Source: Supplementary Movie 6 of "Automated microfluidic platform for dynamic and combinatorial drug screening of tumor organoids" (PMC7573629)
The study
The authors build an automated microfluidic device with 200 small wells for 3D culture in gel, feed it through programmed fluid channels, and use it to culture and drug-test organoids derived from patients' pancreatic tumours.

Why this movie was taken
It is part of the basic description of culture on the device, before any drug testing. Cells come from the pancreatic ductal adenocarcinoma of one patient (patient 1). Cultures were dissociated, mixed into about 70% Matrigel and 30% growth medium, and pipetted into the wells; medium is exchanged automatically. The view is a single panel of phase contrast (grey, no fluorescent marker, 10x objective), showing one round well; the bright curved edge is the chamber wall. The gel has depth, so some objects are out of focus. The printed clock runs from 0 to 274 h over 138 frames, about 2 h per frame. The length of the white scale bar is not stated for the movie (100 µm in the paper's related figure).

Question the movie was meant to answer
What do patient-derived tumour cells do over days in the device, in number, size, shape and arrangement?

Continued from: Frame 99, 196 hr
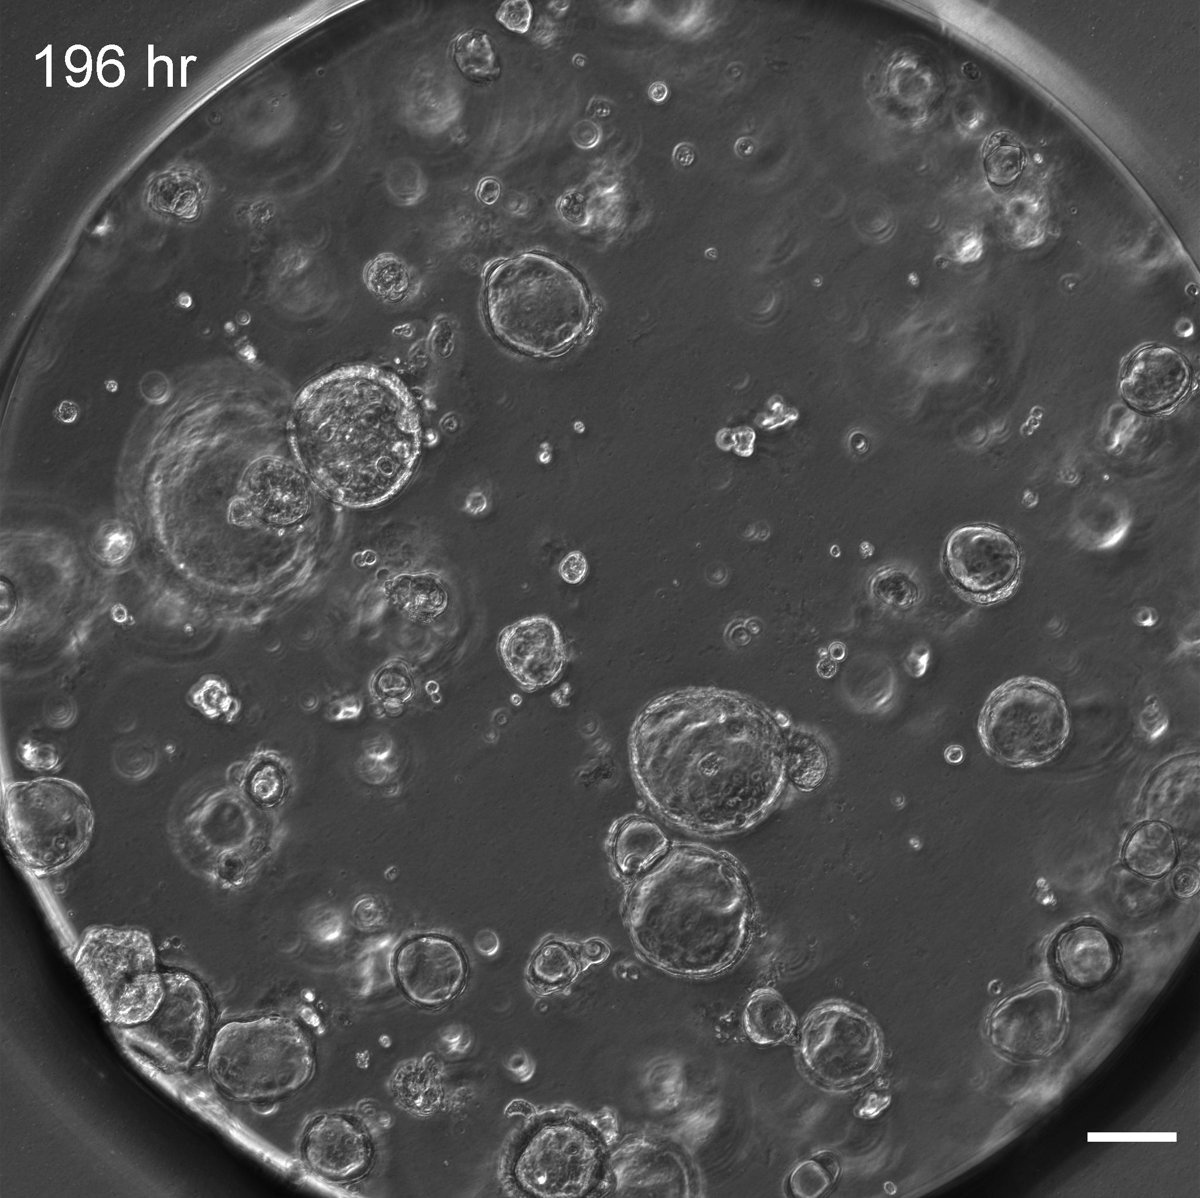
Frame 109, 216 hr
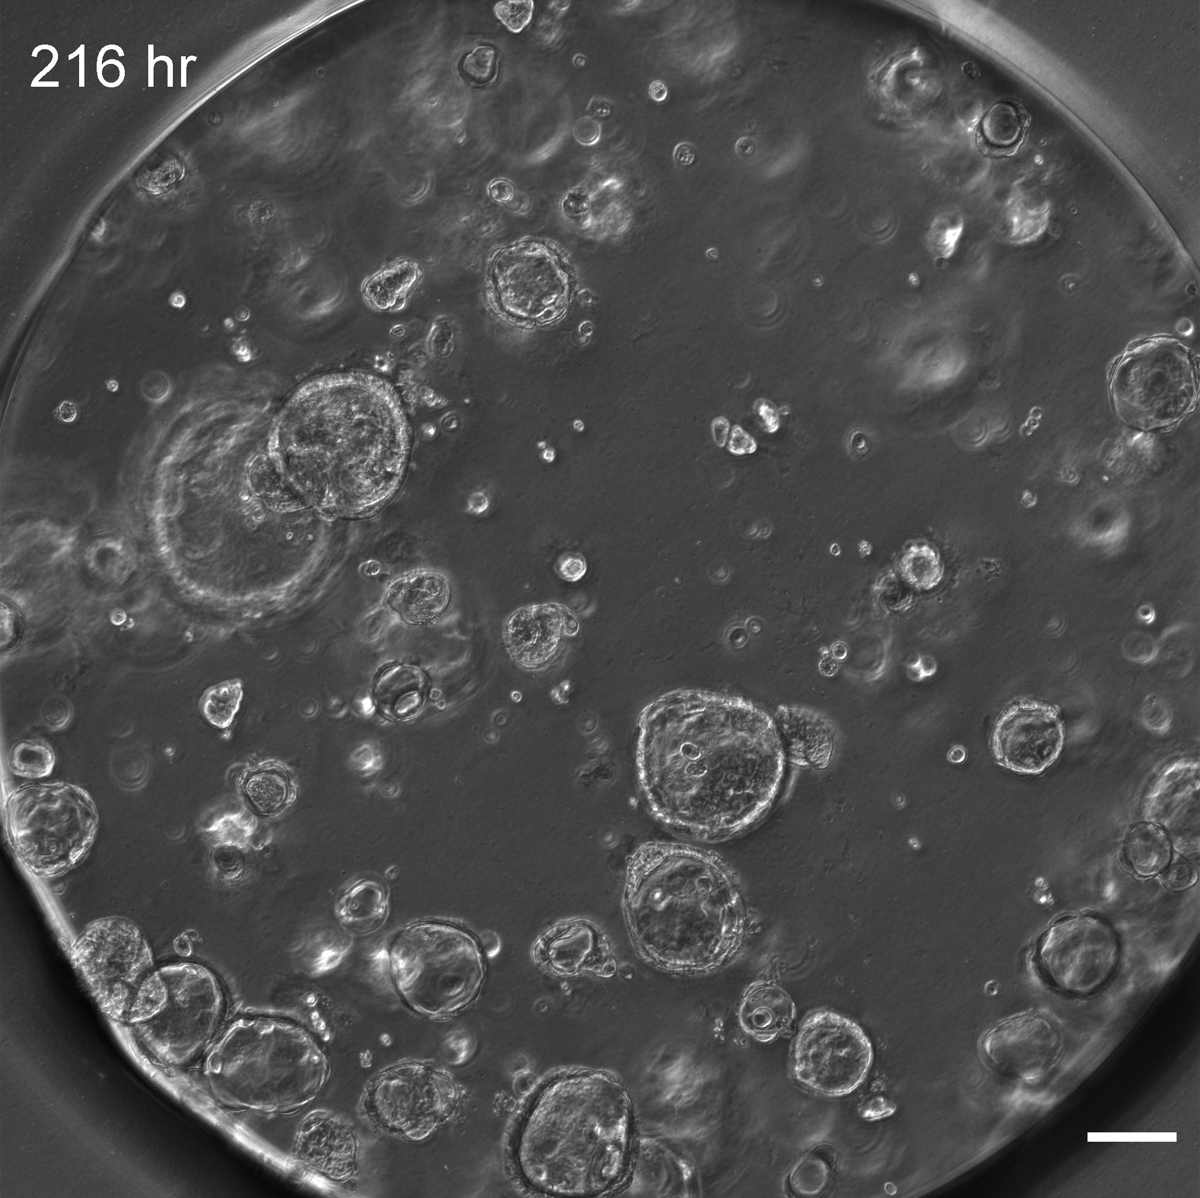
Several inflated cysts now lose fluid almost together, so a shared disturbance may be acting on walls already under strain. The large sphere swells until about 206 h, then drops to roughly its 196 h width between 210 and 212 h. It stays round, so this looks like partial venting rather than the earlier full collapse; granular material beside it may be shed cells. The lower cyst of the pair below centre crumples in the same two hours and is round again by 216 h. Its upper partner and the cyst above centre shrink by 216 h. Medium exchange could shift osmotic load, but other cysts keep filling, which argues against a universal trigger and weakens my purely local reading.

The collapsed cyst at the large sphere's lower left stays compact, overlapped but not visibly fused. Right of centre, a cyst collapses around 202 h, then moves to its granular neighbour, consistent with motility or shared gel tension. The small ring on the lower cyst flattens into a granular cap, perhaps collapsing against it or merging.

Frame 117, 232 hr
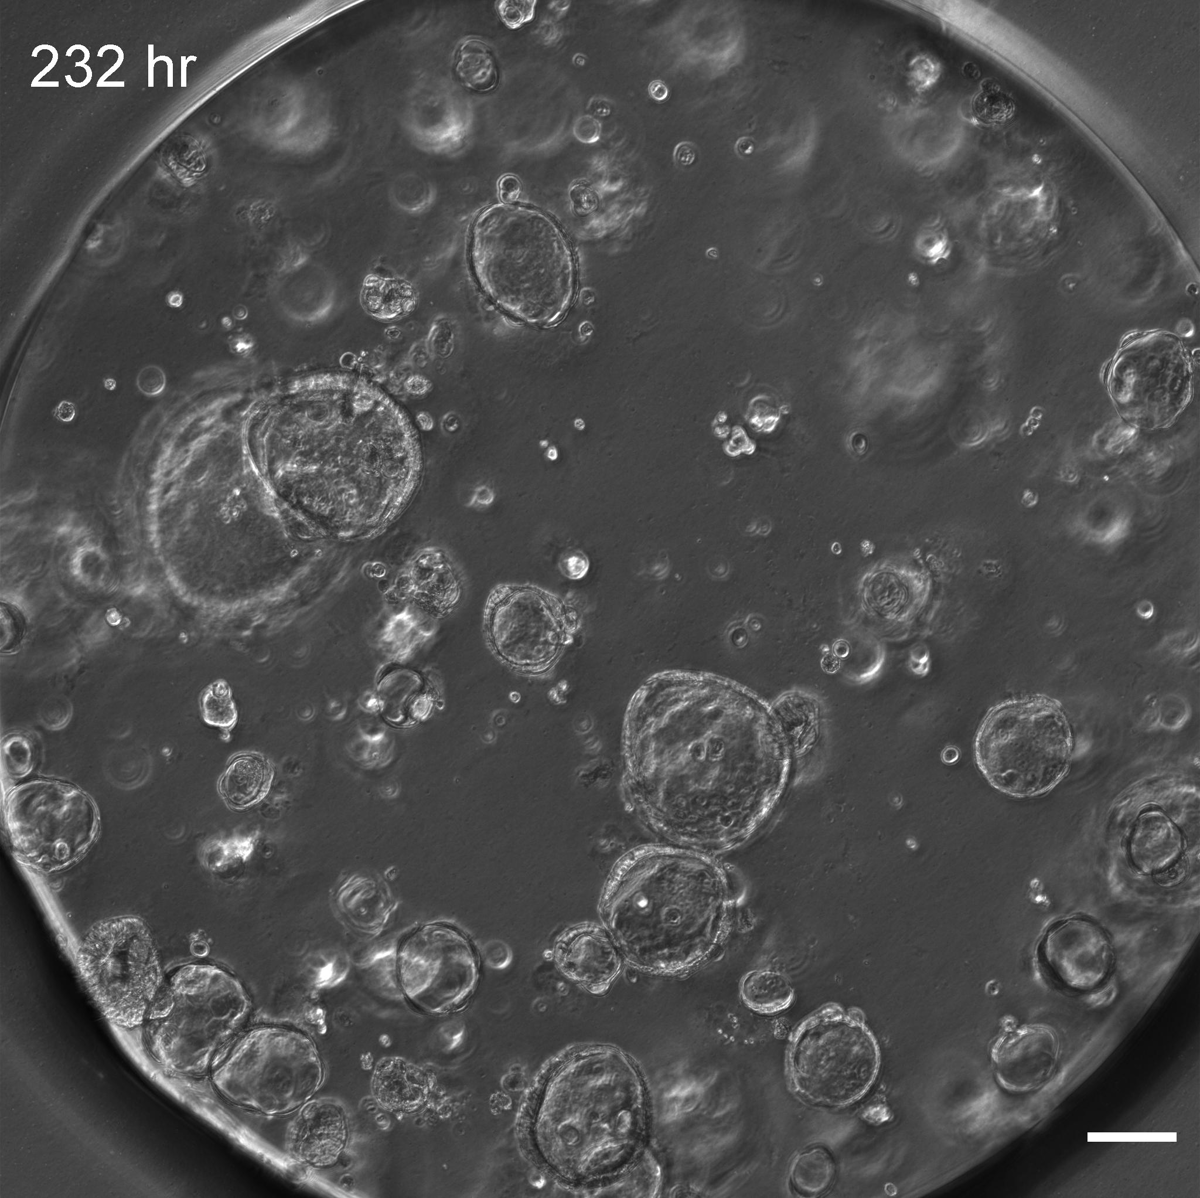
The cysts that vented at about 210–216 h are refilling, so most of these walls resealed and kept secreting. The large sphere regains about a quarter in width, and the cyst above centre reopens by 222 h as a smooth oval that keeps growing. Its elongation suggests uneven wall stiffness or gel resistance. The upper cyst of the pair also widens, a right-hand cyst expands steadily by about a third, and a lobed granular unit left of centre opens into a ring, probably by renewed fluid entry.

Other epithelia fail meanwhile: a deep, blurred cyst below the large sphere contracts to a bright compact body between 218 and 222 h, and a lower-left cyst breaks down between 226 and 230 h into an irregular granular mass with scattered fragments, perhaps shed or dying cells. These staggered losses favour local wall failure again.

The collapsed cyst beside the large sphere is no longer distinguishable; incorporation or overlap could explain this. A small unit rounds up and touches the pair's lower cyst, without visible fusion.

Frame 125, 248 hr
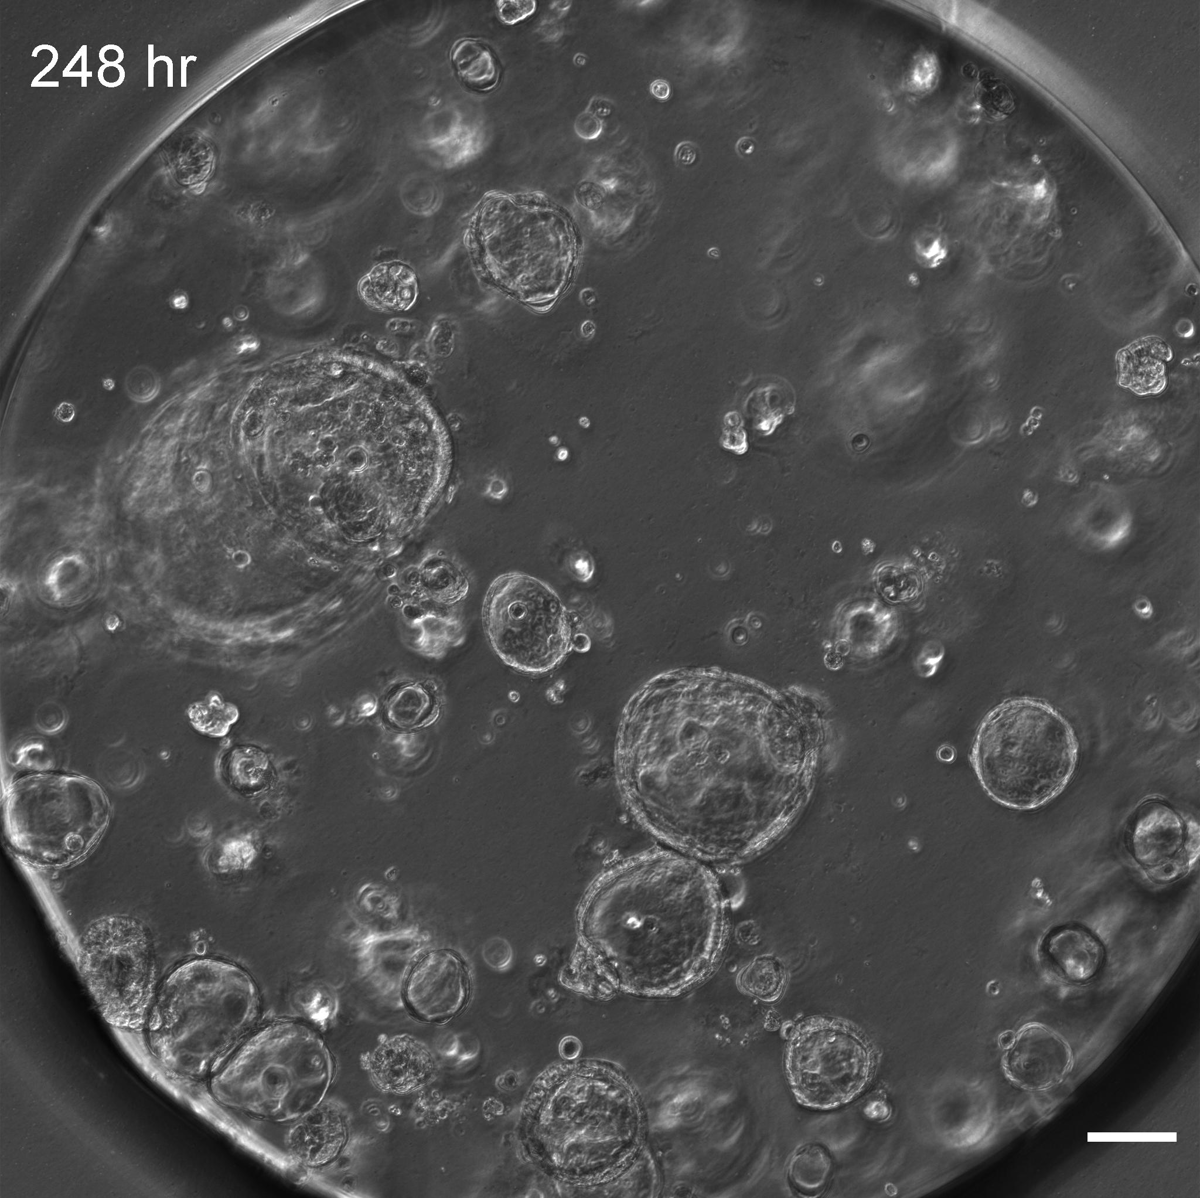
Neighbouring cysts are now pressing together, and at least one pair may be joining. On the left, the sharper cyst and the larger blurred one beneath it both expand, the sharper by roughly a quarter in width. The sharp wall between them, clear at 234 h, is faint and broken by 238 h and survives only as thin, curved folds at 248 h. Lumens inside one cyst of other epithelia do fuse by breaking the junctions between them (PMC12238380), but a focus change or greater overlap in depth would look similar, so fusion remains unproven. A dark granular body lies within the sharper cyst's outline from about 234 h, probably the collapsed neighbour seen through it, or shed cells gathered in the lumen.

Leak and refill continue elsewhere. The upper cyst of the central pair widens as its side ring becomes hard to separate from its wall. The lower one swells until 242 h, contracts by 244 h with a thick, granular wall, and has nearly recovered by 248 h; a cyst to its lower right shrinks in the same two hours, but the upper partner does not. The small unit touching the lower cyst crumples into a granular tail.

The cyst above centre swells, then wrinkles between 246 and 248 h; the right-wall cyst collapses between 236 and 238 h and stays compact. The small central cyst shrinks by 240 h, then reopens with a smooth wall, another sign of resealing and renewed secretion.

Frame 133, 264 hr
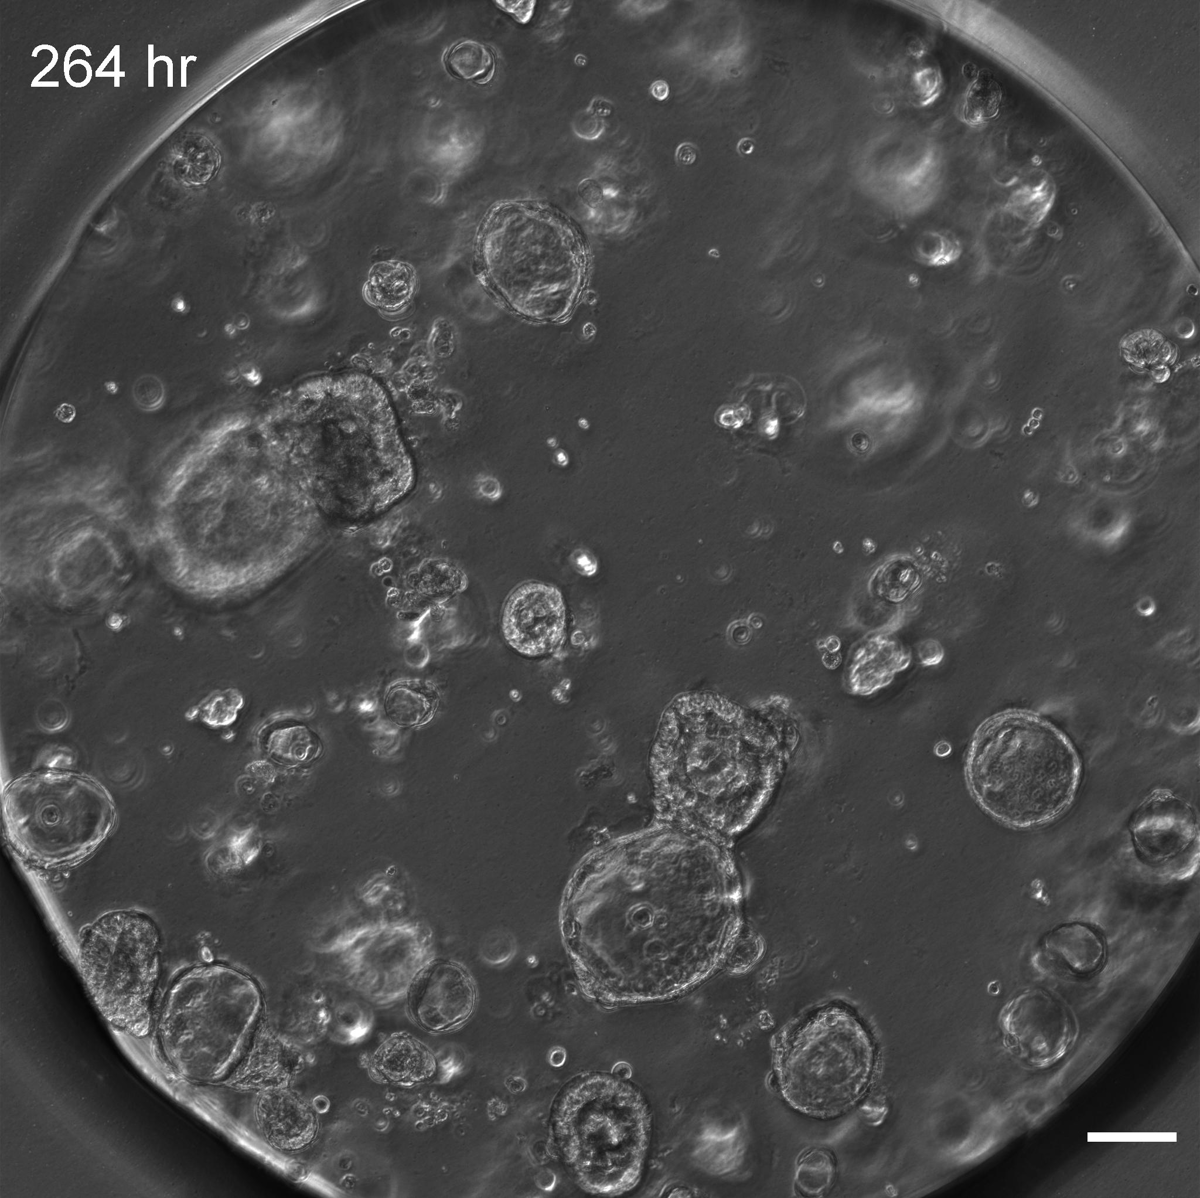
Several of the largest cysts abruptly lose their fluid together. Both large left-hand cysts stay inflated until 262 h, then collapse by 264 h, and the upper cyst of the central pair and a ring to its upper right crumple in those same two hours. A common disturbance, perhaps medium exchange, may have ruptured walls already under strain. Joined lumens could also explain the left pair draining together, but it re-emerges as two bodies with largely separate outlines at different depths, so overlap is as likely and fusion stays unproven.

The collapsed walls look thicker, as expected if stretched cells recoil into taller shapes and fold. The central pair's lower cyst stays taut and ends about a fifth wider, evidence that these two touching cysts keep separate lumens.

Other losses come earlier. By the lower left wall, the inner of two cysts pressed flat against each other breaks down between 256 and 258 h into a granular remnant, while its partner stays full: again the lumens were separate. The small central cyst shrinks from about 256 h, and one near the bottom of the well contracts from 258 h to a small, thick-walled body. Local failure therefore continues too, while the smooth right-hand cyst holds.

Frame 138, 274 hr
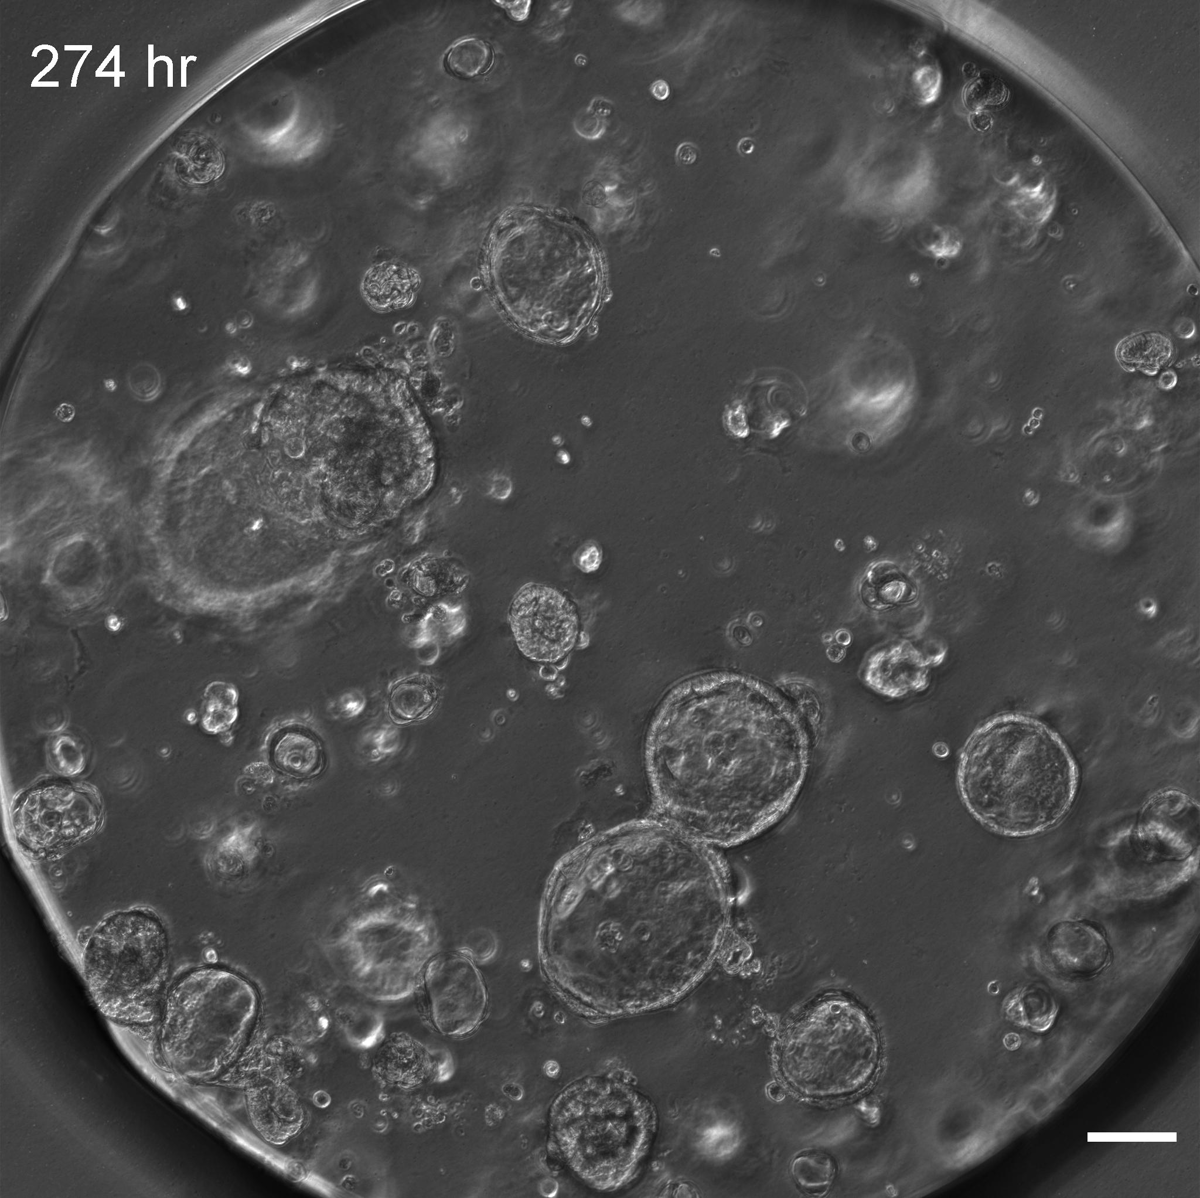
The epithelia that drained at about 264 h are already refilling, so most of their cells kept the junctions and ion transport needed to reseal and pump. The upper cyst of the central pair rounds up by 270 h and is a smooth sphere by 274 h, about a quarter wider, its folded wall stretched thinner again. Its lower partner also widens slightly, and a clear boundary still separates them. Both left-hand cysts re-expand, but the sharper one's granular edge now lies across its larger neighbour, so the wall loss at 248 h was probably overlap rather than joining lumens.

Failure remains local: the left-wall cyst collapses between 272 and 274 h, a small lower-right cyst shrinks by about 270 h, and the small central cyst stays compact.

Over 11 days, some dispersed cells and clumps became large, hollow-looking organoids that cycle between filling and leaking, while others stayed small, solid or single. Growth probably combines proliferation with secretion, though no mitosis was resolved.

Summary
Dissociated pancreatic tumour cells rebuild epithelial units in Matrigel, and many of these become hollow-looking cysts that fill with fluid, leak and refill. At 0 h most cells are single and round, among some small clumps. By 8 h touching cells compact into smooth bodies, probably through cadherin contacts and cortical tension; one clump turns granular by 12 h and probably dies. By 22 h the largest cluster moves against the local gel drift. Possible lumens appear from about 42 h and become much more convincing between 92 and 134 h, when units swell faster than division alone would explain, probably as ion transport draws water inside. Small rings already collapse abruptly at 76–78 and 104–106 h; from 136 h larger cysts repeatedly do so within about 2–4 h, and many refill over several hours, so their walls probably reseal. Some losses are isolated; others nearly coincide, at 172–176, 210–216, 242–244 and 262–264 h. By 274 h the largest cysts are roughly ten times as wide as a starting cell, beside compact organoids, granular remnants and unchanged single cells.

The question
The movie answers this partly. Size and shape are clear: comparing 0, 44, 134, 196 and 274 h, some cells and clumps become large, rounded, thin-walled organoids, while others stay small, lobed or single. Arrangement also changes, as clumps compact (0–8 h), units drift, meet and pass, and enlarged cysts press together (196–274 h). Lasting fusion is not shown: the two units that seemed to join at the lower left wall at 26–32 h are two again by 66 h, and the pair below centre overlaps from about 116 h but separates by 172 h. Number is poorly answered: cell number cannot be counted through depth, overlap and death. No mitosis is resolved, so proliferation is likely but its share of growth, against fluid filling, is unknown.

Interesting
Fast loss and slow refilling (174–184 h is the cleanest cycle) suggest walls that leak and reseal. In mouse pancreatic organoids, opening junctions is enough to collapse the lumen (PMC12807866), whereas drugs that raise or lower contractility did not collapse lumens in branched pancreatic cancer organoids (PMC11269295), which favours leakage over contraction. In the paper's patient 2 movie, the largest hollow organoid grows from 476 to 756 h without a visible collapse at 4 h sampling, so cycling is not inevitable on this device. I am fairly confident of the cycles, less so of the mechanism, or of medium exchange as the trigger for near-coincident losses. Exchange logs, fluorescent dextran and CFTR or myosin inhibition could test this. If confirmed, diameter at one time would be a poor measure of tumour growth.

The central pair touches for days, yet at 244 h only the lower cyst contracts and at 264 h only the upper one collapses. I am fairly confident that their lumens are separate; intact basement membrane might prevent joining. Differently labelled organoids, confocal imaging and laminin staining or digestion could test this.

Some single cells, including two small ones near the upper wall, change little from 44 to 274 h. Their persistence is clear, but they could be quiescent, dead or unable to grow without neighbours. Viability dye, EdU and tracking of sorted single cells and doublets would distinguish these.

